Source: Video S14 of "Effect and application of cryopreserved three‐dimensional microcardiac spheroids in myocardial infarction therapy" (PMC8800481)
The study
The authors make cardiomyocytes from human pluripotent stem cells, select them with the surface protein CD71, form them into aggregates of different sizes ("microcardiac spheroids"), freeze and thaw them, and inject single cells or aggregates into a rat model of myocardial infarction.

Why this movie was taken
Its own caption is empty. The text cites videos S14 to S17 together with the figure panels on passing aggregates through a 27G syringe and on forming aggregates of uniform size. The frames fit the syringe test: a single greyscale transmitted-light view with a dark tapered object entering from the top, probably the syringe needle, although it is not labelled. No fluorescent marker is apparent. It is not stated whether this file shows single cells, aggregates of about 100 µm or aggregates of about 200 µm. No clock or scale bar is visible in the two frames seen, and timing is not given.

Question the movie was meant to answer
What, if anything, comes out of the tip, and in what form and size?

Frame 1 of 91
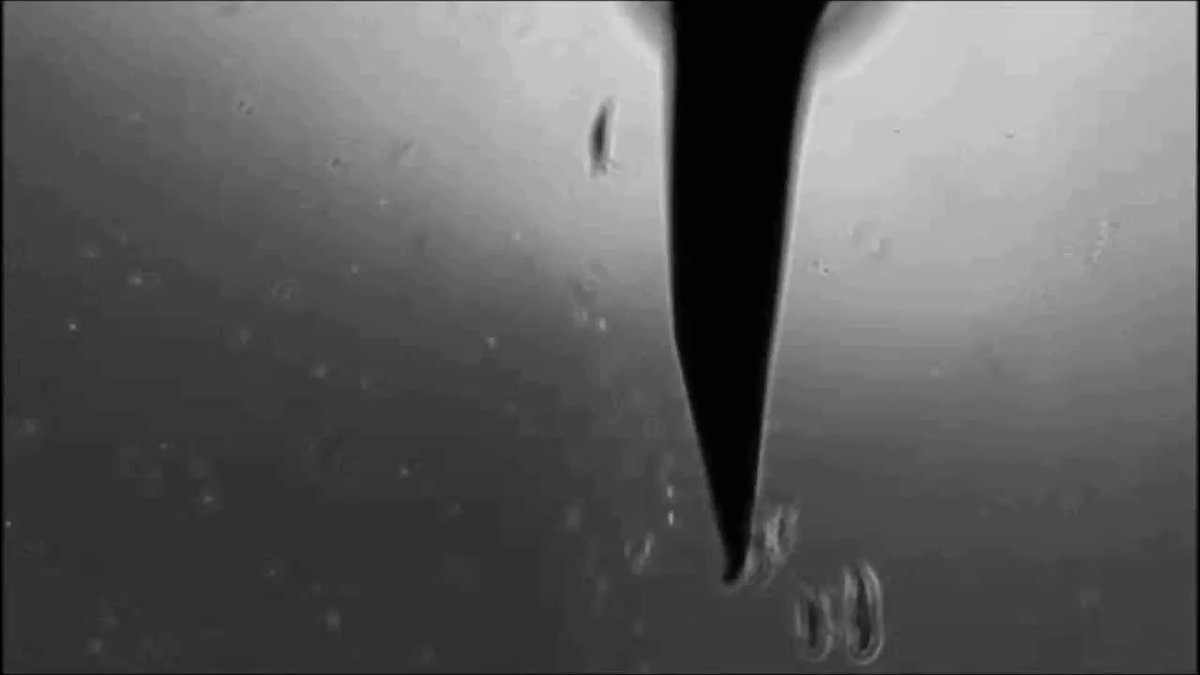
The cells under test are human stem-cell-derived cardiomyocytes, which the authors deliver to infarcted heart either singly or as small aggregates. In cardiac aggregates generally, N-cadherin junctions and desmosomes hold neighbours together, gap junctions couple them electrically, and secreted matrix adds cohesion. Such clusters stay in heart muscle better than dissociated cells (shown in pigs, PMC12208958), but they must first survive the needle. A 27G bore is nominally about 0.2 mm, so a 100 µm aggregate should pass freely, while one near 200 µm would almost fill it and be squeezed and sheared. The test is whether adhesion outlasts that force, or whether the outflow is fragments, single cells and debris.

The dark taper is probably the bevelled needle, standing in fluid that already holds scattered specks, several of them bright and gathered beside the bevel. Three larger elongated bodies lie beside or just beyond the tip. If the shaft is 27G they are very roughly 100 µm wide, but one frame cannot tell aggregates from scratches or material stuck to the dish, so they are not yet evidence of ejection. The specks could be single cells or debris. Whether any of this came from the needle is unknown, and transmitted light alone does not report viability.

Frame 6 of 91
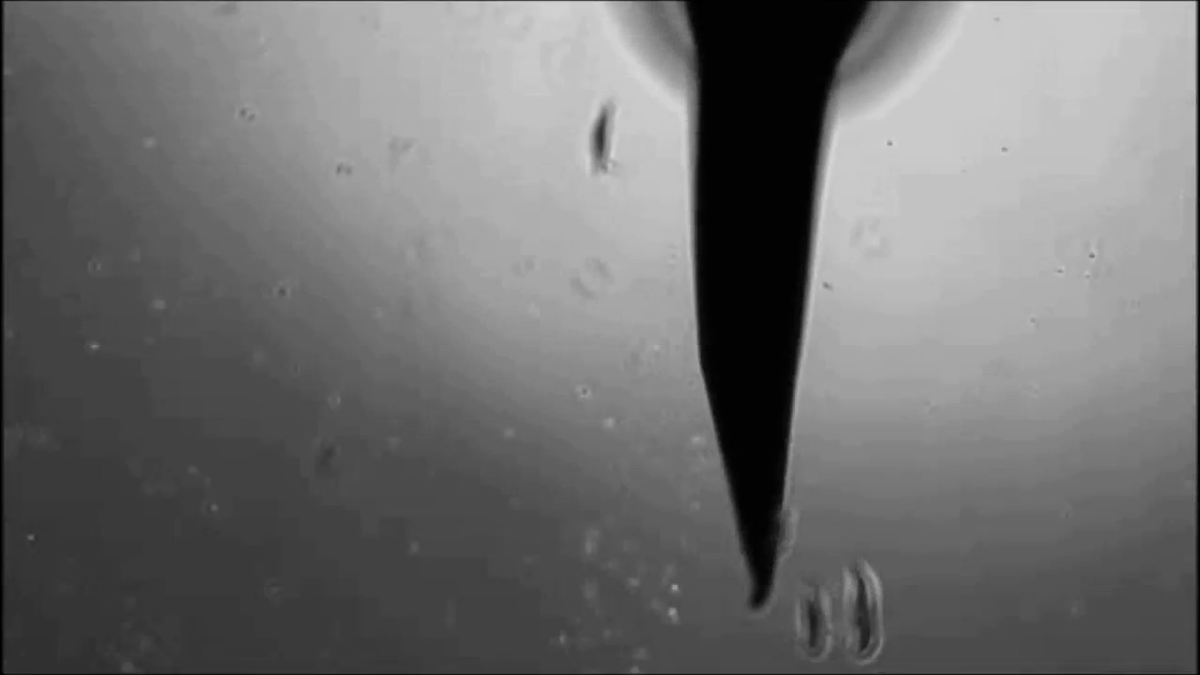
No cardiomyocyte aggregate has visibly left the needle yet; the operator is still positioning it, and the suspended particles are moving with the fluid. As the tip advances and shifts sideways, specks beside the bevel are carried in the direction the needle points, and a bright pair near the tip travels several times farther that way than the tip itself. Distant specks mostly move less. Fluid dragged by the needle could explain part of this, and weak outflow could add to it, but no jet or stream can be traced to the opening.

The two elongated bodies beyond the tip keep their position and doubled outlines while the needle and specks move, so they are not aggregates caught in flight. They, and the similarly fixed mark beside the shaft, are probably scratches on the dish or attached material. If the shaft is 27G, the mobile specks are roughly tens of micrometres or less, compatible with single cells, small clumps or debris; their origin remains unresolved.

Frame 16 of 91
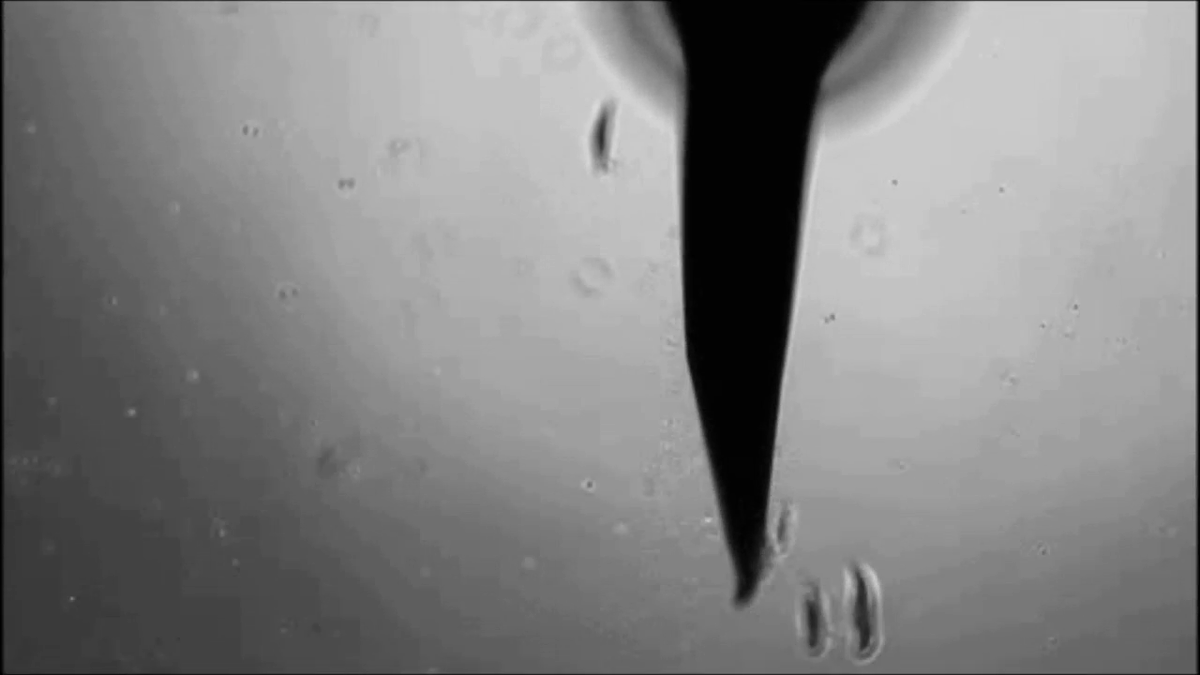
No intact cardiomyocyte aggregate has emerged yet, but fine granules, possibly debris or the first loose cells, now gather beside the sloping bevel, the face where a needle of this kind opens. They lie in a narrow band along that face and stay beside it although the needle slides toward them, so they were not simply uncovered. Slow seepage is one explanation; specks already in the fluid collecting there, or residue washing off the metal, are others, and none can be followed out of the opening.

The suspended specks are carried in the direction the needle points. A ringed speck near the bevel travels roughly 0.3 mm if the shaft is 27G, with its steps shortening, and the bright group near the tip leaves the field. The tip dips briefly and then pulls back past its starting depth, so steady forward drag does not explain this; residual stirring, settling fluid or weak outflow could.

Granular material also shows on the opposite edge of the bevel, where it may be residue on the metal. The elongated body beside it was mostly uncovered by the needle's shift and stays put, supporting a fixed mark rather than an ejected aggregate.

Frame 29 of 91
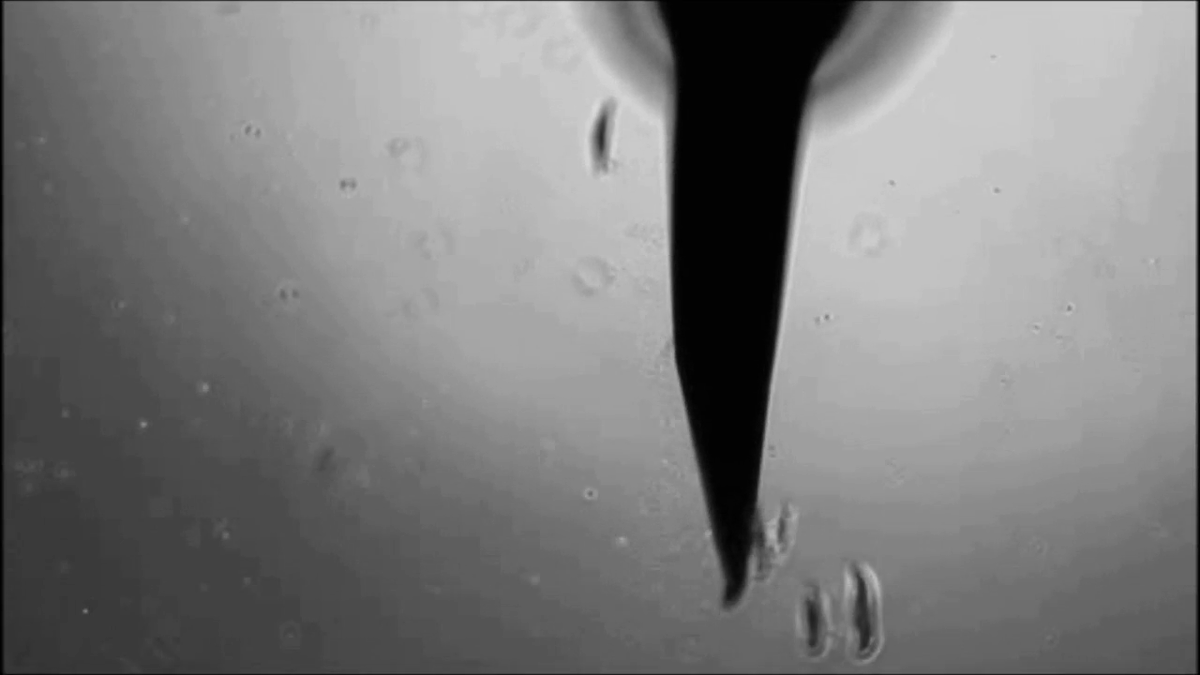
No cardiomyocyte aggregate has been expelled yet, so whether its junctions withstand the bore is still untested, but fine granules keep collecting beside the bevel and now along the lower shaft. The needle slides toward this side, so it is not uncovering them, and a small group beside the shaft moves away from the metal faster than the needle follows. Weak seepage of loose cells or debris before the main push is probable, though residue washing off the metal is not excluded. By the end a small dark clump shows at the upper end of the bevel.

The suspended particles drift much more slowly than before, with a pattern: those on the darker side of the field move toward the needle and in the direction it points, while those on the opposite side creep back toward the shaft. Some specks stay fixed, so the whole view is not shifting. Fading stirring, or a weak outflow drawing in surrounding fluid, could produce this convergence.

More granular material also shows between the opposite edge of the bevel and the fixed mark. It appears as the needle slides aside, by about the width newly exposed, so it was probably lying behind the metal.

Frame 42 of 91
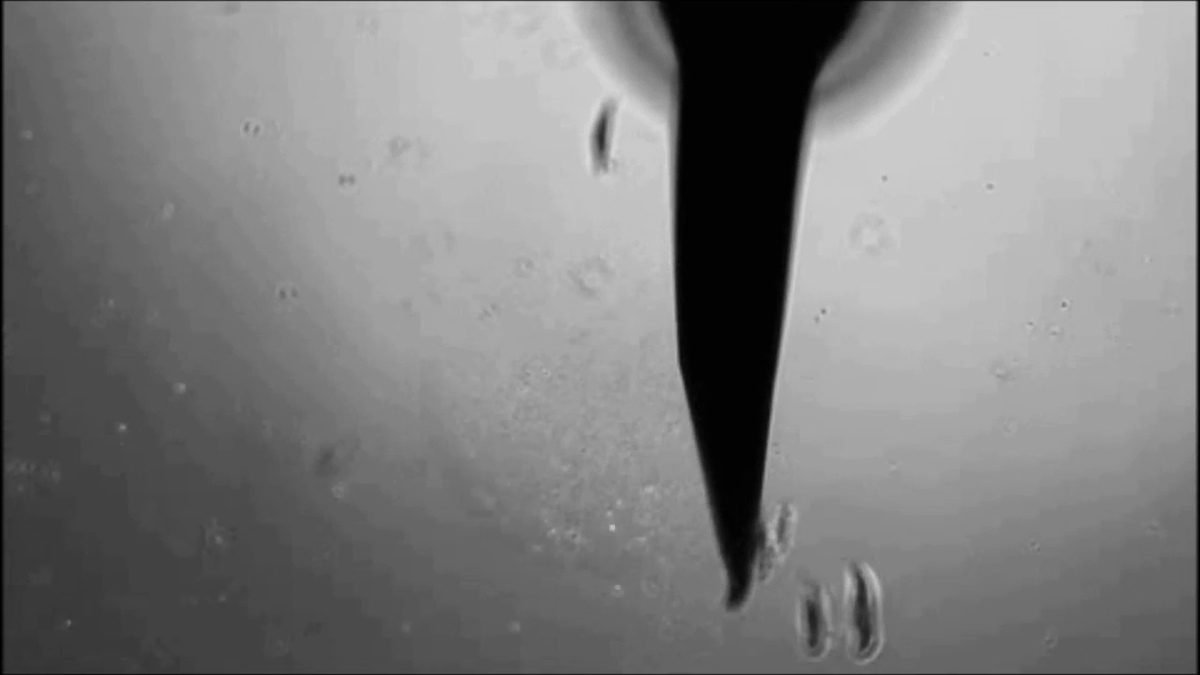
The needle now discharges its load, as a dispersed cloud of fine particles rather than intact cardiomyocyte aggregates. By frame 32 a few dark bodies lie just off the upper end of the sloping bevel; within the next new pictures many more spread outward and partly back along the shaft, then fan into a cloud. The recording updates only intermittently, so speed cannot be judged from how long the cloud seems to linger. Distant specks on that side, which had been drifting toward the needle, now move away, as expected if expelled fluid pushes them; those farther out on the opposite side still creep toward the shaft. This makes stirring alone a poorer explanation.

If the shaft is 27G, most particles are roughly 10 to 30 µm and the largest early body about 40 µm, matching single cells, tiny clumps or debris; a 100 µm aggregate should stand out, and none does. Either a single-cell suspension was loaded, probably the simpler reading, or aggregates lost their junctions in the bore. Viability remains unknown.

The granular material on the opposite edge barely changes, so it was probably residue, not seepage.

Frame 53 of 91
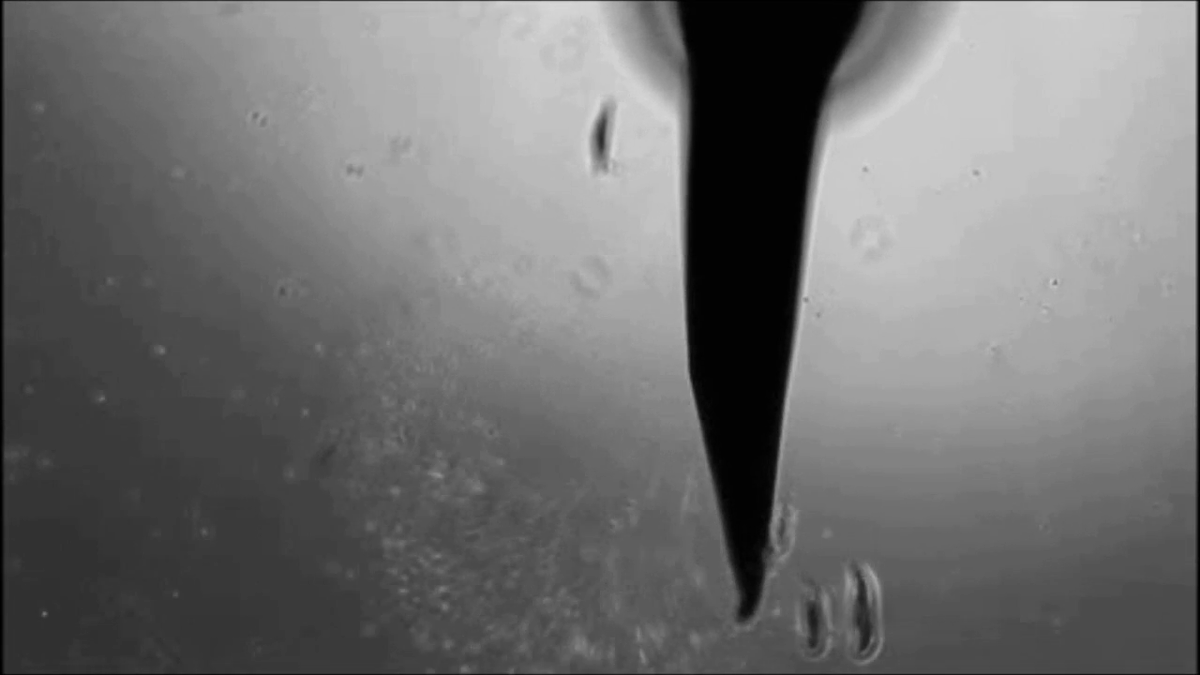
The needle keeps discharging its load, and the cells or cell fragments still come out as a dense suspension of separate small particles. The cloud thickens and its front advances away from the bevel, now reaching past the tip as well, so new material is being added rather than the first puff merely spreading. Particles look discrete at first, then smeared by the end of the interval, which suggests a faster pulse, probably from uneven plunger pressure.

Distant specks beyond the cloud are pushed outward and back along the needle, while those on the opposite side still drift toward the shaft, consistent with displacement and a return flow.

No compact body near 100 µm stands out, though overlap could hide small clumps. The even particle size, without larger remnants, favours a loaded single-cell suspension over sheared aggregates, but does not prove it. The particles' brightness partly reflects the darker background, so it says nothing about viability.

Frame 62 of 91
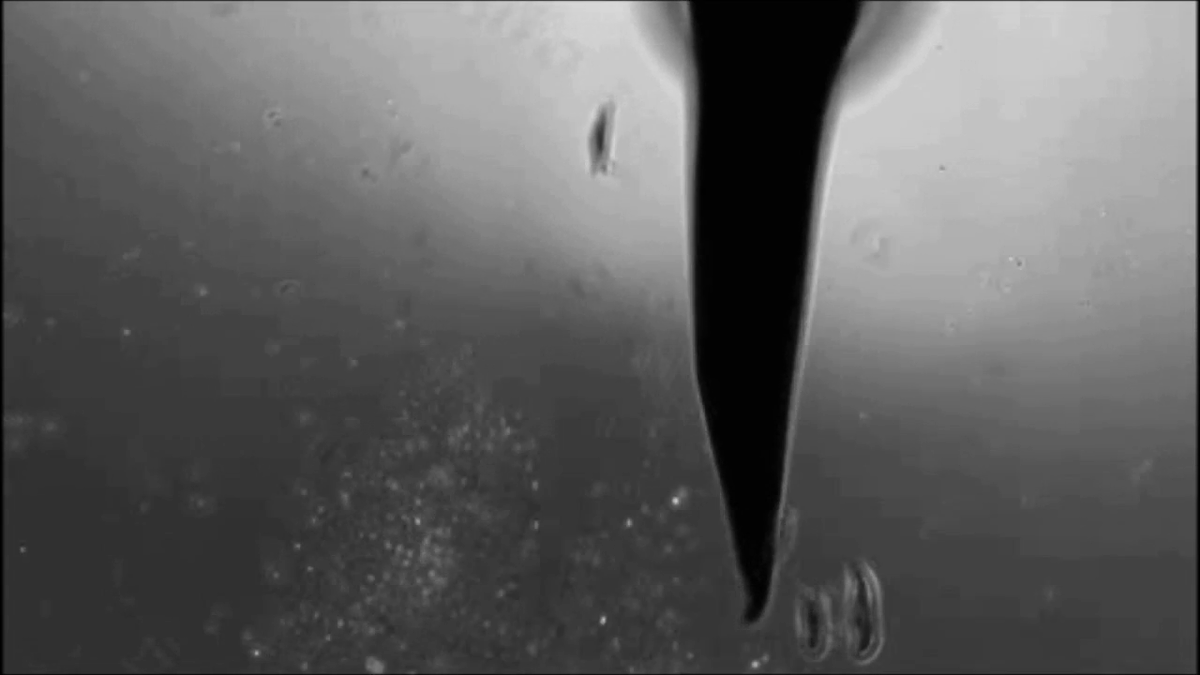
The needle keeps pushing out fluid, but that fluid now carries far fewer loose cells or cell-sized fragments. Fast streaks run along the bevel through most of the interval while a nearly empty gap opens between the needle and the dense older cloud, whose particles resolve as separate dots. By the end a sparser group of discrete bodies lies in that gap. Flow therefore continues after the first bolus with a more dilute load, probably because the suspension was unevenly loaded or had settled; dropping plunger pressure may explain why the streaks finally give way to dots.

Specks beside the upper shaft now move toward it from both sides, clearly farther than in any earlier interval after the initial stirring. That they speed up while the jet runs suggests surrounding fluid replacing what the outflow carries away, on top of a slower background drift.

If the shaft is 27G, the largest new bodies are roughly 30 to 40 µm, perhaps doublets, small clumps or single cells enlarged by glare. No 100 µm aggregate appears, so a loaded single-cell suspension remains the simpler explanation. The particles stand out more partly because the background darkens, which says nothing about viability.

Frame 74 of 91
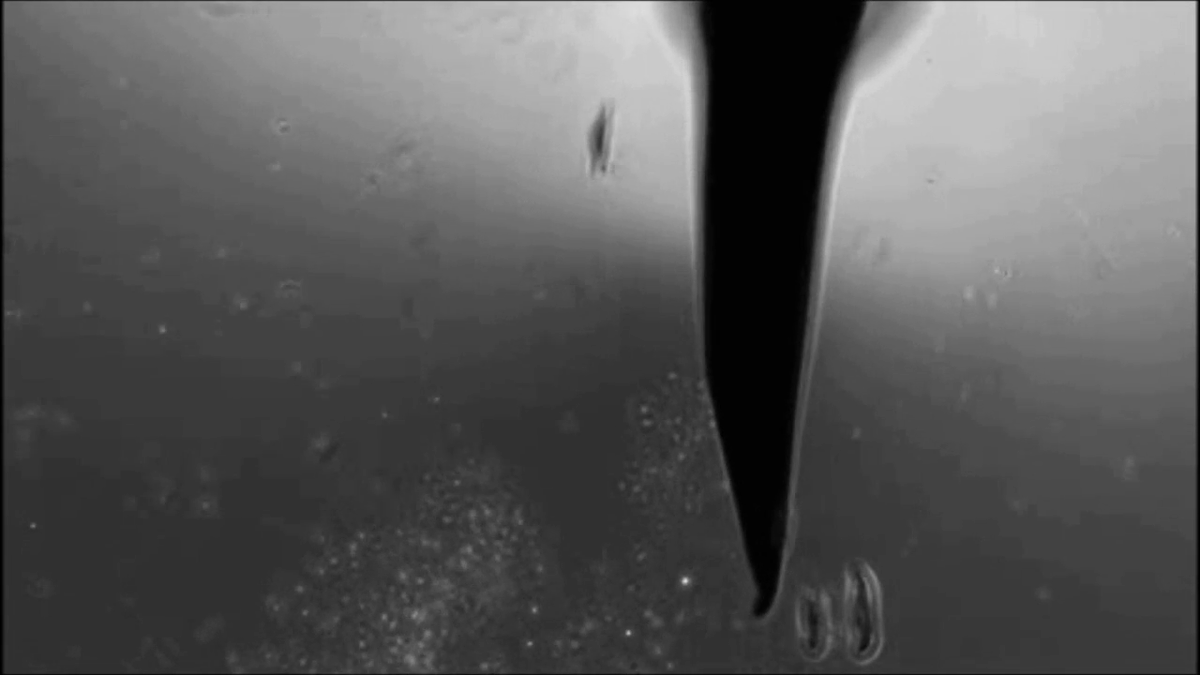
The needle releases one more brief pulse of loose cells or cell-sized fragments, then appears to pause. A fresh group of discrete particles appears quickly beside the upper bevel early in the interval. After that it hardly spreads or thickens and only sinks slowly in the direction the needle points, as do the older cloud and the bright body near the tip.

With the push weakened, distant specks on the discharge side reverse and drift back toward the shaft. This supports expelled fluid as the cause of their earlier outward motion. On the opposite side the inward drift drops sharply, which fits fluid having been drawn in mainly while the jet was running, with a slow background circulation underneath.

The particles remain separate, mostly about 15 to 40 µm if the shaft is 27G, with no 100 µm body. A loaded single-cell suspension remains likeliest, although shear-dispersed aggregates are not excluded. Whether the cells are alive cannot be judged.

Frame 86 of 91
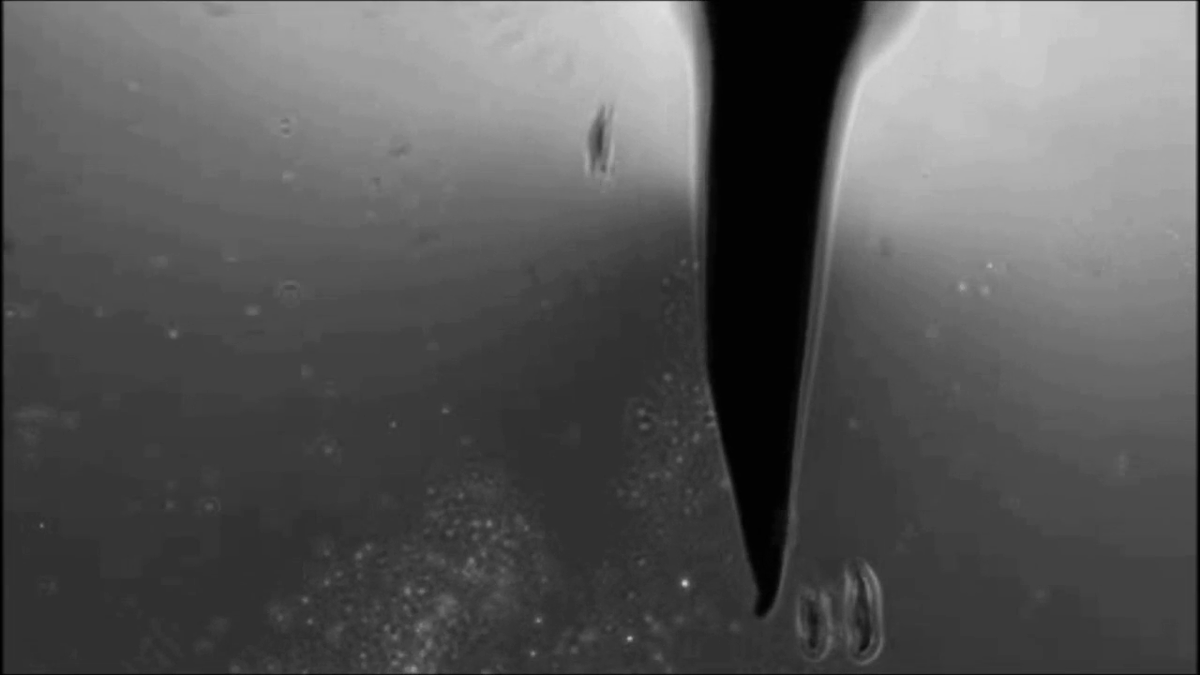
The needle probably releases one last trickle of loose cells or cell-sized fragments, then the system goes nearly quiet. Early in the interval a sparse trail of fine particles appears beside the shaft upstream of the bevel, then persists and hardly grows. The needle jerks slightly toward that side as this happens, so the trail was not simply uncovered. Darkening helps show it, but the same place was as dark at frame 69 without such a trail, so at least part of it is newly arrived. It could be weak backflow along the shaft, or residue shaken off the metal by the jerk; no particle can be followed from the opening.

The older cloud settles slightly and the bevel group barely moves, while outlying specks drift only slowly toward the shaft. With almost no outflow this slow drift is probably background circulation, leaving the faster inflow during the jet as replacement of expelled fluid.

Still no 100 µm aggregate appears, and the separated particles do not visibly regroup. A loaded single-cell suspension remains the simplest reading; viability is unknown.

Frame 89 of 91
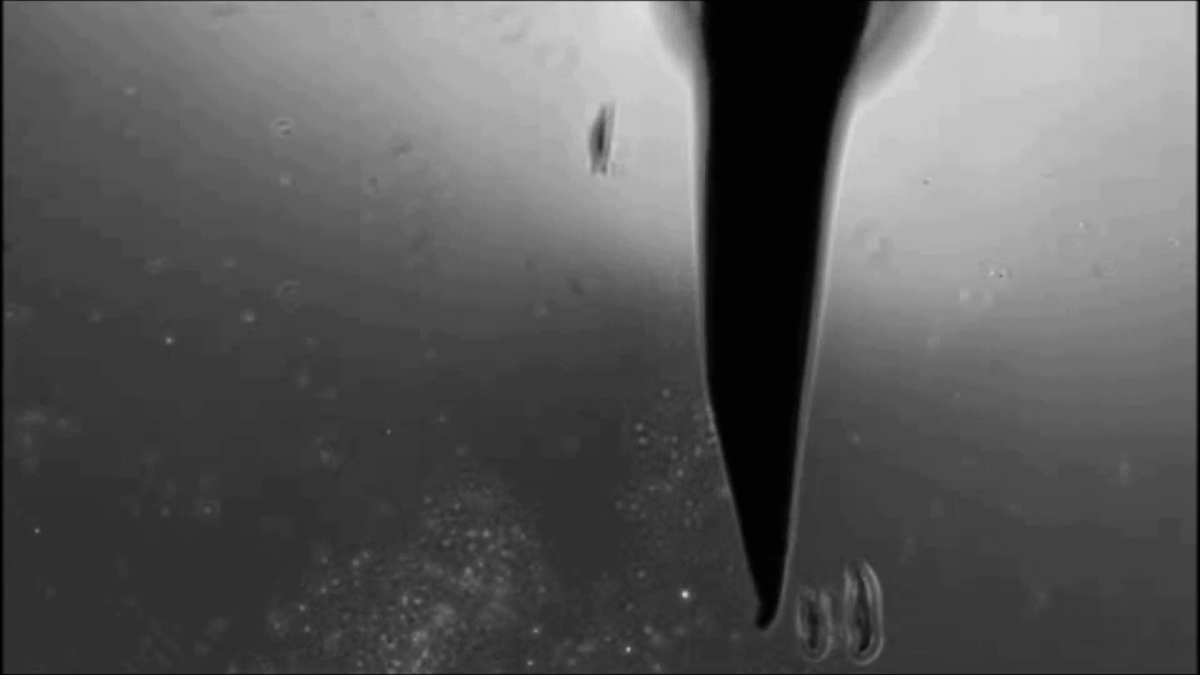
The needle releases no clearly new cells over this interval; the cells or cell-sized fragments already expelled are simply carried a short way as the needle advances slightly. The bevel group moves most, the older cloud less and distant specks least, all in the direction the needle points, while the fixed marks stay put. Specks on the discharge side also move slightly away from the shaft, so their inward drift has stopped. The falling displacement with distance fits an advancing needle pushing fluid ahead and aside; a weak last push of the plunger could contribute, but no fresh plume shows it.

The fine trail beside the shaft fades as the background brightens there, without visibly flowing away, so it has probably lost contrast rather than dispersed. Its fading does not show where it came from: a last trickle and residue from the shaft both remain possible.

The particles neither clump nor include a 100 µm body, so a loaded single-cell suspension remains likeliest; viability is still unknown.

